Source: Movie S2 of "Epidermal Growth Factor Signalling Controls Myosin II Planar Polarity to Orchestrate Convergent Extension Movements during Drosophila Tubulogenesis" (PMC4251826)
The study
The authors film the Malpighian (renal) tubules of living Drosophila embryos, track their cells, and test how cell behaviour and tubule shape are controlled during development, using genetics and laser ablation.

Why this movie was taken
It is part of the basic description of normal tubule development, with no experimental perturbation. Left panel: an anterior Malpighian tubule in a ctB-Gal4>UAS-Stinger dsRed embryo; the nuclear red fluorescent protein marks tubule nuclei, shown in white. Part of another tubule may enter the field. Right panel: a computer reconstruction (SIMI Biocell) of the distal region of the same tubule, from manually tracked nuclei. Each sphere is the position of one nucleus; the star is the tip cell, at the distal end. Black and white are arbitrary colours assigned to groups of spheres at 197:15 min, not a fluorescent marker. Anterior is left, dorsal up. z-stacks were taken every 45 s; the printed clock (min:s) runs from 00:00 to 197:15. Scale bar (left panel) 10 µm.

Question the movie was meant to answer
How do the nuclei of the distal tubule change position relative to one another over time, and how does the shape of the tubule change?

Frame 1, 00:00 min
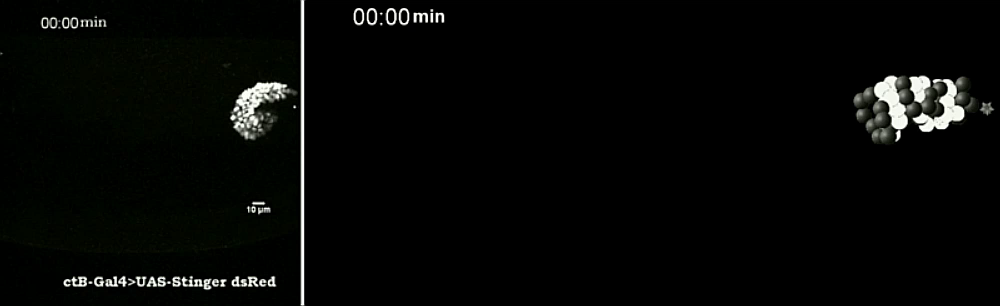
The Malpighian tubule is the fly embryo's developing kidney tubule, a single-layered epithelial tube that buds from the gut near the midgut–hindgut junction and ends blindly at its distal tip. Earlier work shows that the tip cell is singled out there and supplies EGF signals that support division of its neighbours. Once division is over, the tubules become much longer and thinner, with only two cells encircling the lumen (PMC3898071). With few new cells to add length, this is thought to depend on cells changing neighbours: they intercalate around the circumference and so spread along the axis. Tracking nuclei through an unperturbed tubule can test this, although nuclei report cell position and not the junctions or forces that move cells.

At the start, the anterior tubule is still short, stout and hooked. Its ctB-Gal4-driven nuclear dsRed shows nuclei packed several abreast. In the reconstruction, the distal nuclei form a compact cluster, only about twice as long as wide, with the tip cell just beyond its posterior end. A companion view that turns this same reconstruction end-on shows two adjacent tracked groups as neighbouring rings, each with roughly eight or more nuclei around an open lumen. The tubule therefore still has most of its narrowing ahead of it. One frame cannot show whether rearrangement has begun.

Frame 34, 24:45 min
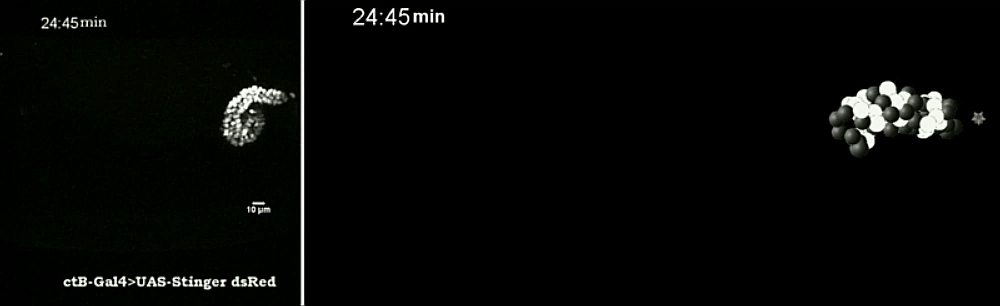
The distal tubule is beginning to lengthen, slowly and so far with little narrowing. For roughly the first 12 minutes the tip cell drifts ventrally by about two nuclear widths and toward the cluster, which hardly changes length. After that, the nuclei at the bend move steadily anteriorly while the tip cell returns dorsally and stays posterior, so the span from bend to tip ends about a tenth longer than at the start. The tubule is therefore extending between its two ends, not simply being carried forward. In the dsRed view, the distal arm also looks slimmer and more clearly set off from the bend.

Neighbouring nuclei shift and spread apart locally, but the groups keep their order along the axis and most of the region remains several nuclei across. This fits early intercalation, though cell stretching or a tilt of the tubule could contribute to so small a change. The gap opening beside the tip cell may reflect stretching there, and whether the tip is pulled or anchored cannot be read from nuclei.

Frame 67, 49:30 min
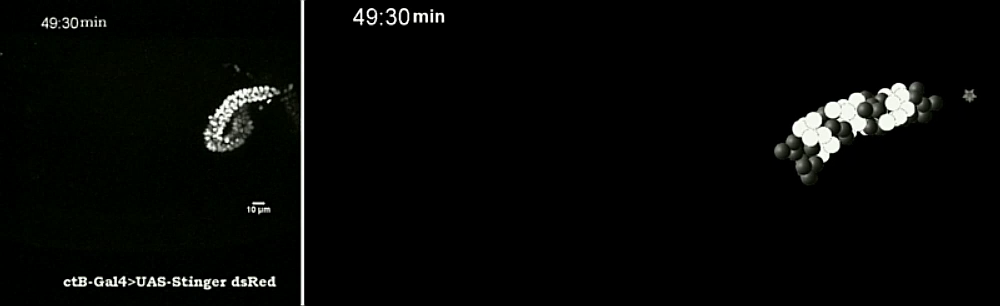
The distal tubule now narrows as it lengthens, as expected of convergent extension. The span from bend to tip grows by roughly a third, while the middle of the tracked region becomes about a quarter narrower. Most of the lengthening comes from anterior advance of the bend, fastest at about 28–37 min and slower afterward; the tip cell moves dorsally but remains at the posterior end. In the dsRed view, the distal arm becomes a longer, slimmer arch.

Groups that began as short adjacent rings, overlapping in this view, now draw apart along the axis and lie more nearly one after another, as alternating bands. Neighbouring nuclei are therefore redistributing along the axis, which strengthens the case for intercalation over simple stretching or transport. Bending and rotation could contribute to the apparent sorting, since the tubule also becomes more oblique. In other extending epithelia, polarised myosin II shrinks junctions to drive such exchanges; it may do so here, but nuclei cannot show it. Several nuclei still span the tube, so narrowing is incomplete.

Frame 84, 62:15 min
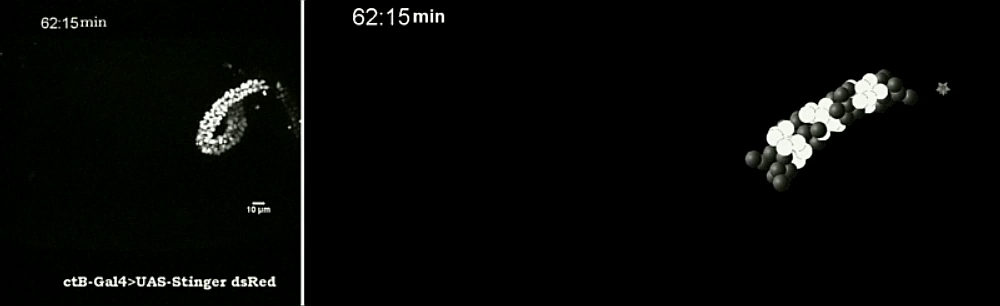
The whole distal tubule is now moving anteriorly through the embryo, and its own lengthening has slowed. The bend and the tip cell advance together at a similar, fairly steady pace, so the span between them grows by only about 4%, and the tracked epithelium by about 5–8%, in nearly 13 minutes. Until now the tip cell had stayed posterior while the bend pulled away. In other anterior tubules, the bend is guided forward while the tip cell holds an alary muscle, lets go and recoils forward to the next one (PMC3898071). Such a release could explain the joint advance, but no muscle or contact is visible here. The tracked region also tilts as its posterior end rises, and its arch straightens.

Rearrangement continues locally. Between the middle and distal white groups, black nuclei spread into an oblique band and the distal white group becomes more compact, while the bend group hardly changes and the order along the axis holds. This fits continued slow intercalation, though rotation of the tube could expose different nuclei. The tube is only slightly narrower and still several nuclei across, so convergent extension remains incomplete.

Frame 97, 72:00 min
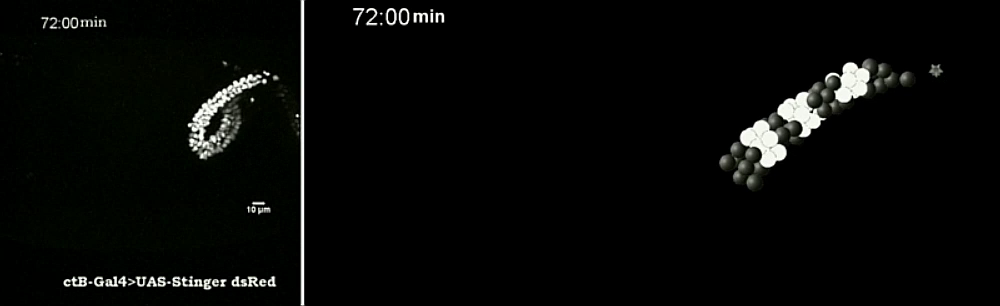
The distal tubule lengthens faster again after its slow spell, and the gain increases toward the tip. The bend advances anteriorly at a fairly steady pace, while the tip cell moves mainly dorsally and only slightly anteriorly, so the span between them grows by roughly a tenth. All three white groups draw apart by a little over a tenth, and the black nuclei between them form clearer bands. Proportionally most is gained beyond the distal white group, where a compact cluster of black nuclei strings out into a tapering row. The gap beside the tip cell does not widen, so stretching there cannot explain the gain.

Near the bend, the white group becomes less drawn out across the tube and black nuclei shift beside it. The width falls only modestly, but this redistribution fits neighbour exchange, with cells probably moving from around the circumference into the axis. Rotation may account for some of the shifts. In the dsRed view, the distal arm is longer and slimmer, and the loop behind it more open. The groups keep their order, so the rearrangement is local, without long-range mixing, and several nuclei still span the tube.

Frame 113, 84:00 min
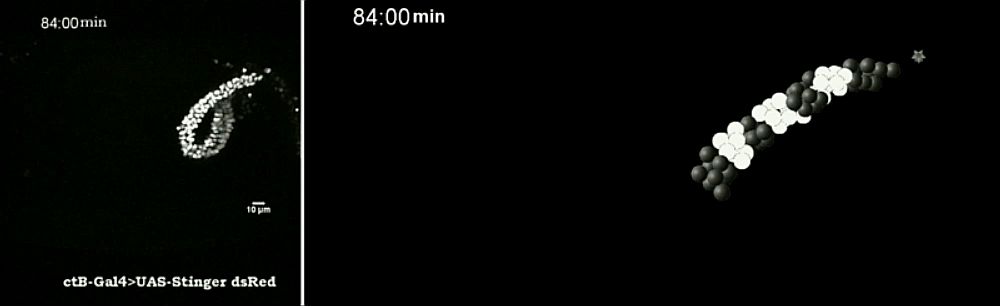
The distal tubule keeps lengthening along the whole tracked region, slightly more in the stretch nearest the bend. The bend advances anteriorly and slightly ventrally at a steady pace. The tip cell also moves anteriorly and dorsally, but less far, and its anterior drift fades near the end, so the span between them grows by roughly a tenth. The bend and middle white groups separate by about 12–15%, the middle and distal groups by somewhat less than a tenth, and the black nuclei beyond them spread by about a tenth; the gap beside the tip cell stays the same.

The black nuclei between the bend and middle groups emerge as a clear band, and the distal white group flattens from a patch across the tube into one drawn out along it. Both fit continuing local intercalation, although overall width hardly falls. White nuclei vanish from the dorsal side and appear ventrally beside the distal group, so some rolling of the tube probably contributes. In the dsRed view, the loop opens further, consistent with the bend outpacing the tip.

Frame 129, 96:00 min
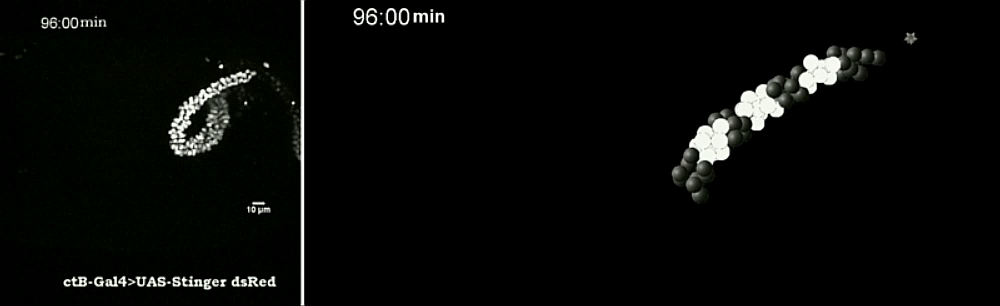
The distal tubule keeps extending, mainly along the stretches between the white groups. The bend advances anteriorly at a fairly steady pace. The tip cell moves mainly dorsally, with a small anterior drift only in the last few minutes, so the span between them grows by slightly under a tenth. The bend and middle groups and the middle and distal groups separate to a similar extent, by about 8% each, while the black nuclei beyond the distal group hardly spread. Since that last stretch had been lengthening before, cells probably rearrange along the whole region with local rates that vary over time.

Between the middle and distal groups, the clump of black nuclei draws out along the axis, and the distal white group spreads toward it into a thinner patch. The black nuclei at the bend also become less bunched across the tube. All this fits intercalation, although black nuclei emerging dorsally beside the bend group could reflect rolling. The gap beside the tip cell widens slightly late on, so local stretching or tip movement probably adds a little length.

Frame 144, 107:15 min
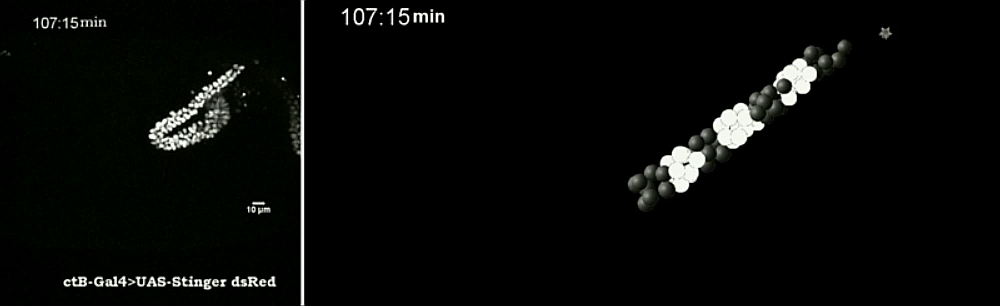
The distal tubule straightens as well as lengthens, turning from an arch into a nearly straight rod. Movement is slow until about 100 min; then the bend advances anteriorly and slightly ventrally more than twice as fast as before, while the tip cell follows at roughly half to two-thirds of the bend's pace. The bend-to-tip span grows by slightly under a tenth, but part of that probably comes from unbending, so true elongation is smaller. In the dsRed view, the open loop becomes a tight hairpin, as though the tubule were drawn out between its ends; the nuclei cannot show whether tension or forces within the epithelium straighten it.

Neighbour rearrangement continues: the black band between the bend and middle groups loosens along the axis as those groups separate by about 15%. A gap opens in the middle group and then closes, and one black nucleus comes to lie over the distal group. These shifts fit local intercalation, though rolling could explain the last. Overall width barely changes.

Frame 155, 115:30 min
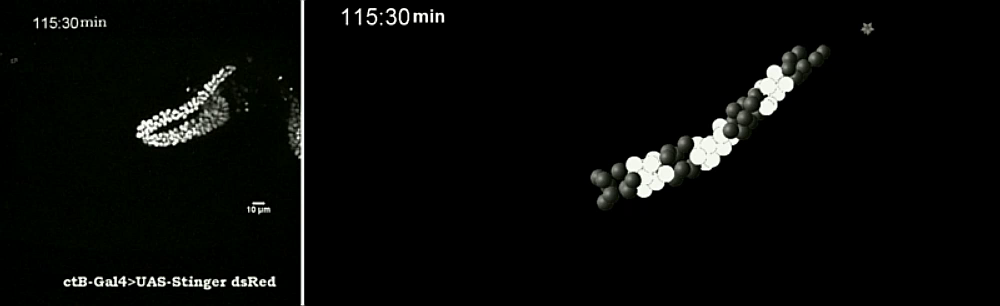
The distal tubule keeps lengthening, and this time straightening cannot explain the gain: the rod bows ventrally around its middle white group, reversing its earlier curvature. The bend advances steadily and almost directly anteriorly, at about twice the tip cell's pace, while the middle of the tube moves anteriorly and ventrally. The direct span grows by about 5%, and slightly more along the curve. The bowing suggests that the tube is not simply being pulled taut between its ends; surrounding tissues or a shifted path of advance may steer it.

Extension is now mostly distal. The middle and distal groups separate by about a tenth and the gap beside the tip cell widens a little, while the bend and middle groups barely part. The middle group changes from a broad patch to a narrower one drawn out along the axis, as intercalation predicts, though rolling could contribute. The black nucleus lying over the distal group slips back to its border, so that overlap was not lasting mixing.

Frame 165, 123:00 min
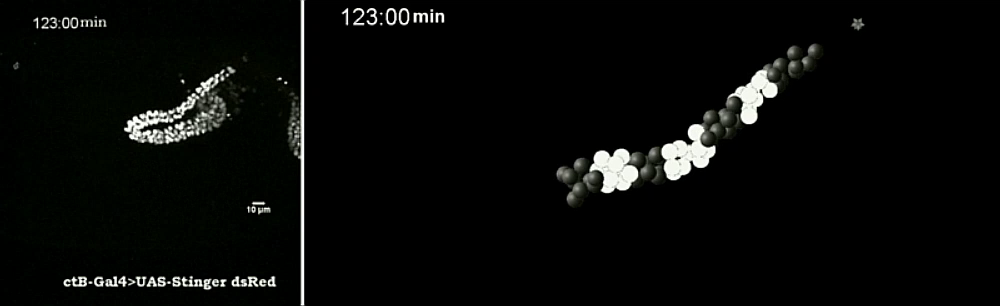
The distal tubule keeps elongating, with most of the gain away from the compact bend group. The bend advances anteriorly at a steady pace, roughly three times faster than the tip cell, so the direct span grows by about 6%, and slightly more along the curve. The ventral bow deepens as the middle of the tube sinks and the segment next to the bend levels out, so unbending cannot account for this gain.

The clearest change is near the tip, where the black nuclei beyond the distal white group draw out into a slimmer strip while the gap to the tip cell stays the same. The middle white group also lengthens along the axis, with small gaps opening, and the black nuclei between it and the bend group spread into a looser, narrower band. This fits intercalation converting circumference into length, though cell stretching could open gaps and the deepening bow could expose other nuclei. The bend group remains broad, so narrowing is uneven along the tube.

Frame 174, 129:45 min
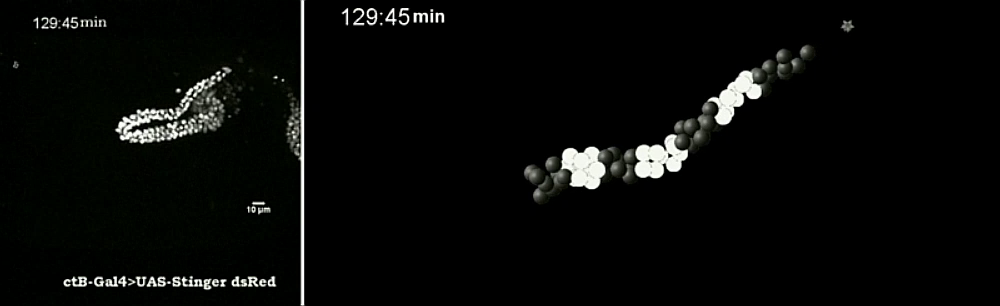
The distal tubule keeps elongating, and its middle shows local sorting that fits intercalation well. The bend advances steadily and almost directly anteriorly, about three times as far as the tip cell, which hardly moves until about 126 min and then follows. The span between them grows by about 6%, and the gap beside the tip cell stays the same, so the gain lies within the epithelium.

In the middle white group, overlapping nuclei resolve into two neat files along the axis. One nucleus that protruded dorsally is drawn into line, narrowing the tube there, although a slight roll could also tuck it in. The distal white group and the black nuclei beyond it also string out into slimmer rows. The bend group remains broad and compact, so narrowing is still more advanced distally. Only about two nuclei now lie abreast on the visible face of the middle group, but others may be hidden behind, so the final two-cell circumference cannot be inferred.

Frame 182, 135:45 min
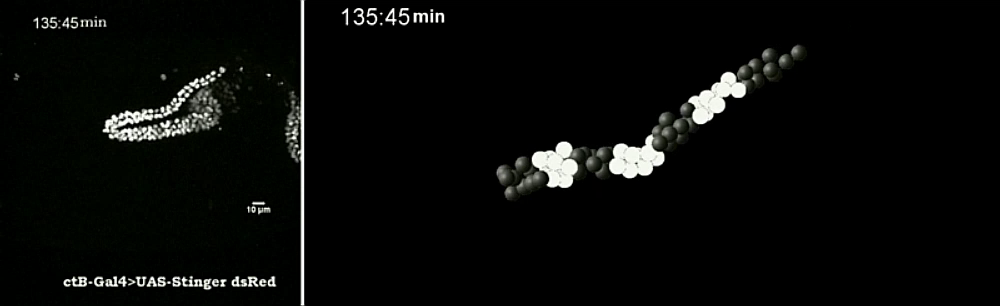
The distal tubule keeps extending, and the gain is greatest toward the tip: the stretch from the distal white group to the last black nucleus lengthens by about a tenth as that group draws out along the axis, while the white groups part from one another by only about 3–6%. The bend advances steadily and anteriorly, about two and a half times as far as the tip cell by 135:00, and the tracked epithelium lengthens by about 5%. The tip cell is not plotted in the last frame, probably a tracking gap.

The two files in the middle group were a passing arrangement: their near-square foursome becomes staggered, and a gap behind it opens and closes as a ventral nucleus joins the row. Such slipping between neighbours fits intercalation, though a small roll could produce part of it. At the bend, black nuclei that were clumped string out into a ventral file, suggesting rearrangement is reaching this end. The adjacent white group still does not narrow; it loosens, with one nucleus protruding dorsally. In the dsRed view, the hairpin lengthens and its arms become more closely parallel.

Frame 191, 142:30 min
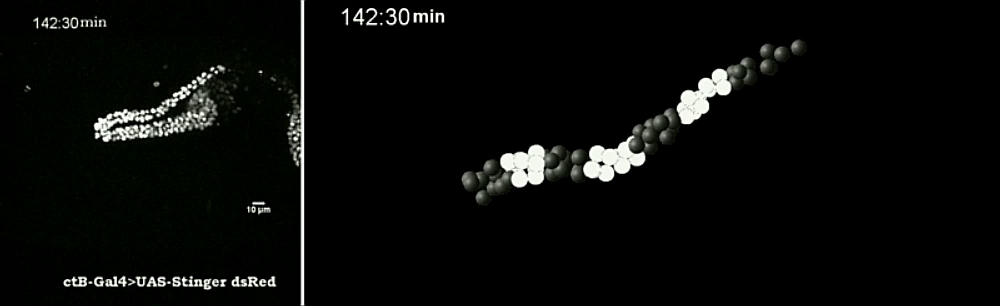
The distal tubule keeps elongating by roughly a tenth, now with its distal end almost fixed. The bend advances anteriorly at a steady pace, while the last plotted nucleus near the tip hardly moves, rising only slightly dorsally. The tip cell itself remains unplotted. Other work describes tip cells attaching to neighbouring tissues, which could hold this end, but no attachment is visible here.

The gain is shared along the region but proportionally largest beyond the distal white group, where black nuclei spread from a cluster into a sparse chain, opening a gap. Neighbour exchange there is likely, though cell stretching may add to the gap. The middle white group also loosens from about 138 min, as a gap opens between its two rows and persists. At the bend, the protruding nucleus comes to align with a dorsal row, slightly narrowing the white group; this fits intercalation reaching this broader end, although a small roll could contribute.

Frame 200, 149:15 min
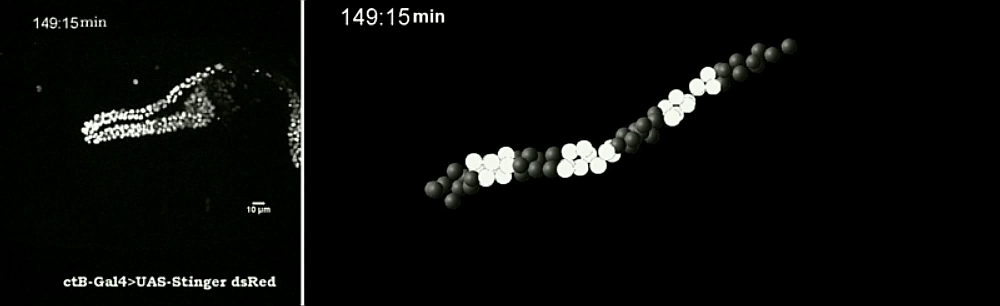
The distal tubule keeps elongating, and its nuclei spread along the axis at several places at once. The bend advances anteriorly at a steady pace, about four times as far as the last plotted nucleus near the tip, so the tracked span grows by roughly 8%. White groups separate from one another by about 8–9%, with less gain beyond the distal group.

The distal white group divides into two small clusters, with a gap opening between them from about 147 min, while the gap among the black nuclei nearer the tip closes as they even out into a chain. That earlier gap was therefore not lasting stretch; local slippage between neighbours fits better, although a small roll could reveal nuclei that fill it. The bend's white group draws out along the axis by roughly a sixth, its stacked rows becoming staggered, but it narrows little. Intercalation probably continues there too, with lengthening not yet matched by visible narrowing.

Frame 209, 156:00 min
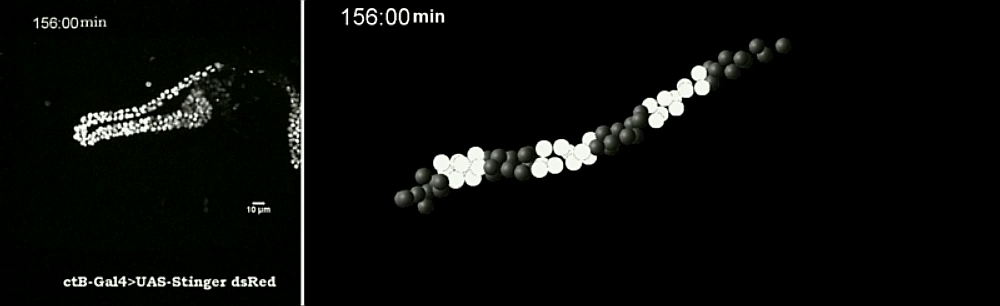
The distal tubule keeps elongating by about 7%, with its distal end still nearly fixed: the bend advances steadily, roughly five times as far as the last plotted nucleus near the tip. The gain is greatest between the bend and middle white groups, which separate by nearly a tenth; the stretches nearer the tip lengthen by about 6%.

Among the black nuclei of that faster stretch, one emerges at about 151–153 min between nuclei previously stacked across the tube and stays there as the cluster becomes more staggered. This resembles a cell inserting between neighbours, though a small roll could expose it. The distal white group closes the gap that had divided it, and its nuclei settle into a staggered double row. That split was therefore temporary slippage, not lasting stretch. The bend's white group remains broad, while the black nuclei ahead of it dip ventrally, probably following the turn of the hairpin, which looks blunter in the dsRed view.

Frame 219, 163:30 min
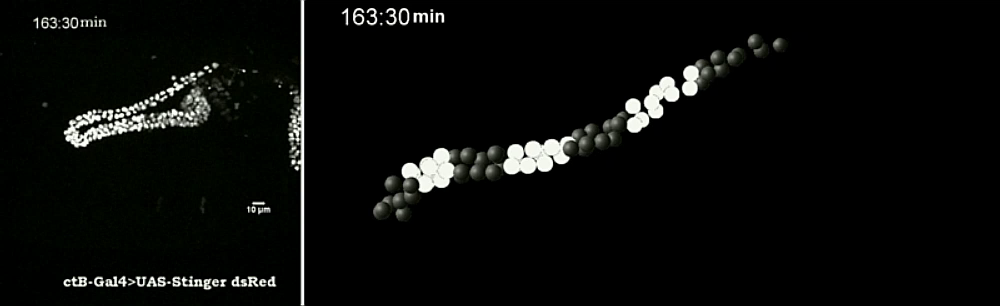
The distal tubule keeps elongating by about 6%, and its nuclei sort into orderly rows over a longer stretch than before. The bend advances steadily, anteriorly and somewhat ventrally, while the last plotted nucleus near the tip barely moves. The gain is proportionally greatest distally: the middle and distal white groups separate by nearly a tenth, and the bend and middle groups by about half as much.

From about 160 min, the middle group's irregular cluster resolves into two files along the axis, becoming slimmer but not yet longer. The adjacent black nuclei toward the bend also settle into two rows. Neighbouring groups aligning together fits intercalation narrowing this stretch, though similar files earlier proved transient and a roll could line nuclei up. In the distal group, the two nuclei nearest the tip separate from the rest; whether this gap is slippage or stretch is unclear. The bend's white group tilts ventrally but stays broad, probably because it is entering the hairpin turn.

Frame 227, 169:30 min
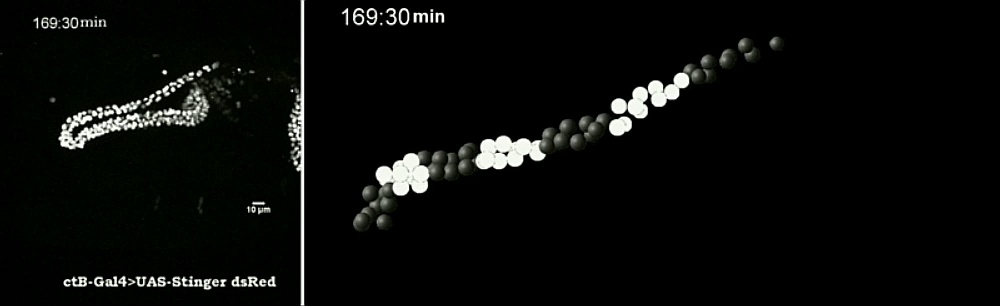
The distal tubule keeps elongating by about 5%, with the gain now confined to its distal half. The bend advances anteriorly and ventrally while the last plotted nucleus near the tip barely moves. The middle and distal white groups separate by about 8%, and the chain beyond the distal group lengthens similarly, but the bend and middle groups do not part.

The distal group gives the clearest sign of neighbour exchange. Its two nuclei nearest the tip, previously side by side across the tube, gradually become staggered along the axis, and the gap behind them closes. That gap was therefore probably slippage between cells, not lasting stretch, although a small roll could add to the staggering. The black nuclei between the separating groups also draw out along the axis. In the middle group, the neat files loosen again from about 167 min as nuclei at its bend-facing end overlap, so that alignment too was passing. The bend's white group stays broad and compact, as the nuclei ahead of it turn more steeply ventrally.

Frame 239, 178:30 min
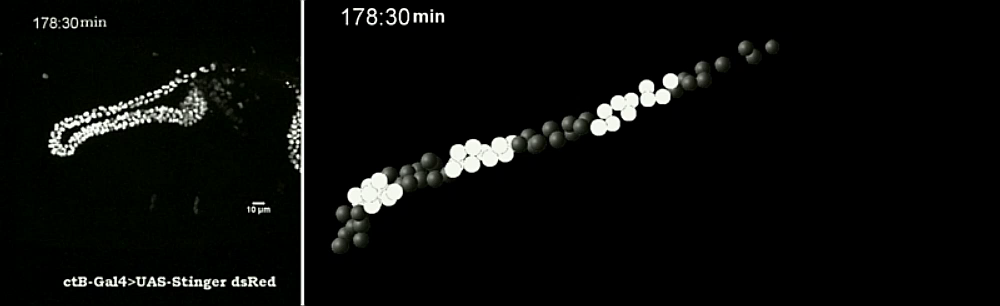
The distal tubule keeps elongating by about 5%, most strongly between the middle and distal white groups, which separate by about a tenth; the other intervals gain roughly half as much. The bend advances anteriorly and ventrally, several times farther than the last plotted nucleus near the tip, so the distal end still lags almost fixed.

The black nuclei in the fastest stretch draw out into a longer, slimmer strip, as intercalation predicts. Overlapping nuclei at the bend-facing end of the middle group separate early on, and one then slides steadily toward the bend until it leads the group, leaving the rows staggered. An overlapping pair in the distal group likewise spreads along the axis later. These gradual slips fit neighbour exchange, though a small roll could contribute. The black nuclei beside the bend group lose their stacked pairs, partly because this segment tilts ventrally. The bend group stays broad, while a small gap widening in the sparse chain near the tip may be stretch or slippage.

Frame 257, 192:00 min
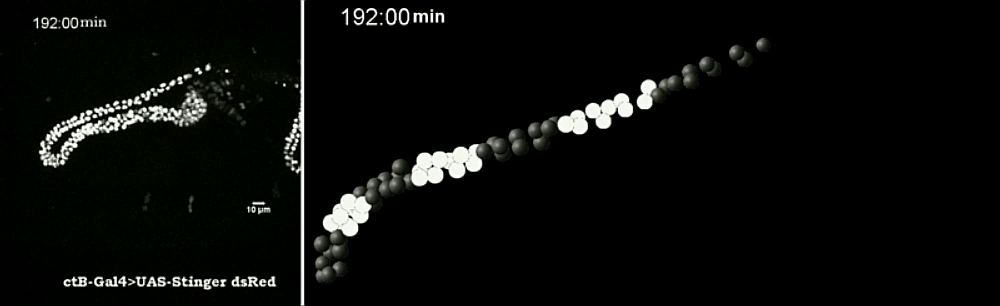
The distal tubule keeps elongating, by about 6% along its curve, with the gain concentrated toward the tip. The bend end now moves mainly ventrally and only a little anteriorly, about three times as far as the last plotted nucleus near the tip. The distal white group and that last nucleus separate by roughly a tenth, mainly because the adjacent black nuclei draw out into a thinner strip. The middle and distal groups part by about 5%, and the bend and middle groups hardly at all.

The distal group becomes slimmer as most of its nuclei string out along the axis, which fits intercalation. Its two tip-most nuclei separate again from about 183 min and lose some of their earlier stagger, so that rearrangement was partly reversible. In the middle group, a ventral nucleus slips toward the bend until it abuts the leading one, with no net lengthening; a small roll could contribute.

The bend group stays broad but tilts steeply, and its overlapping nuclei begin to open into two files in the last few minutes. The nuclei ahead of it now point almost straight ventrally, so the hairpin end is hooking ventrally. Guidance by surrounding tissues is possible but not visible.

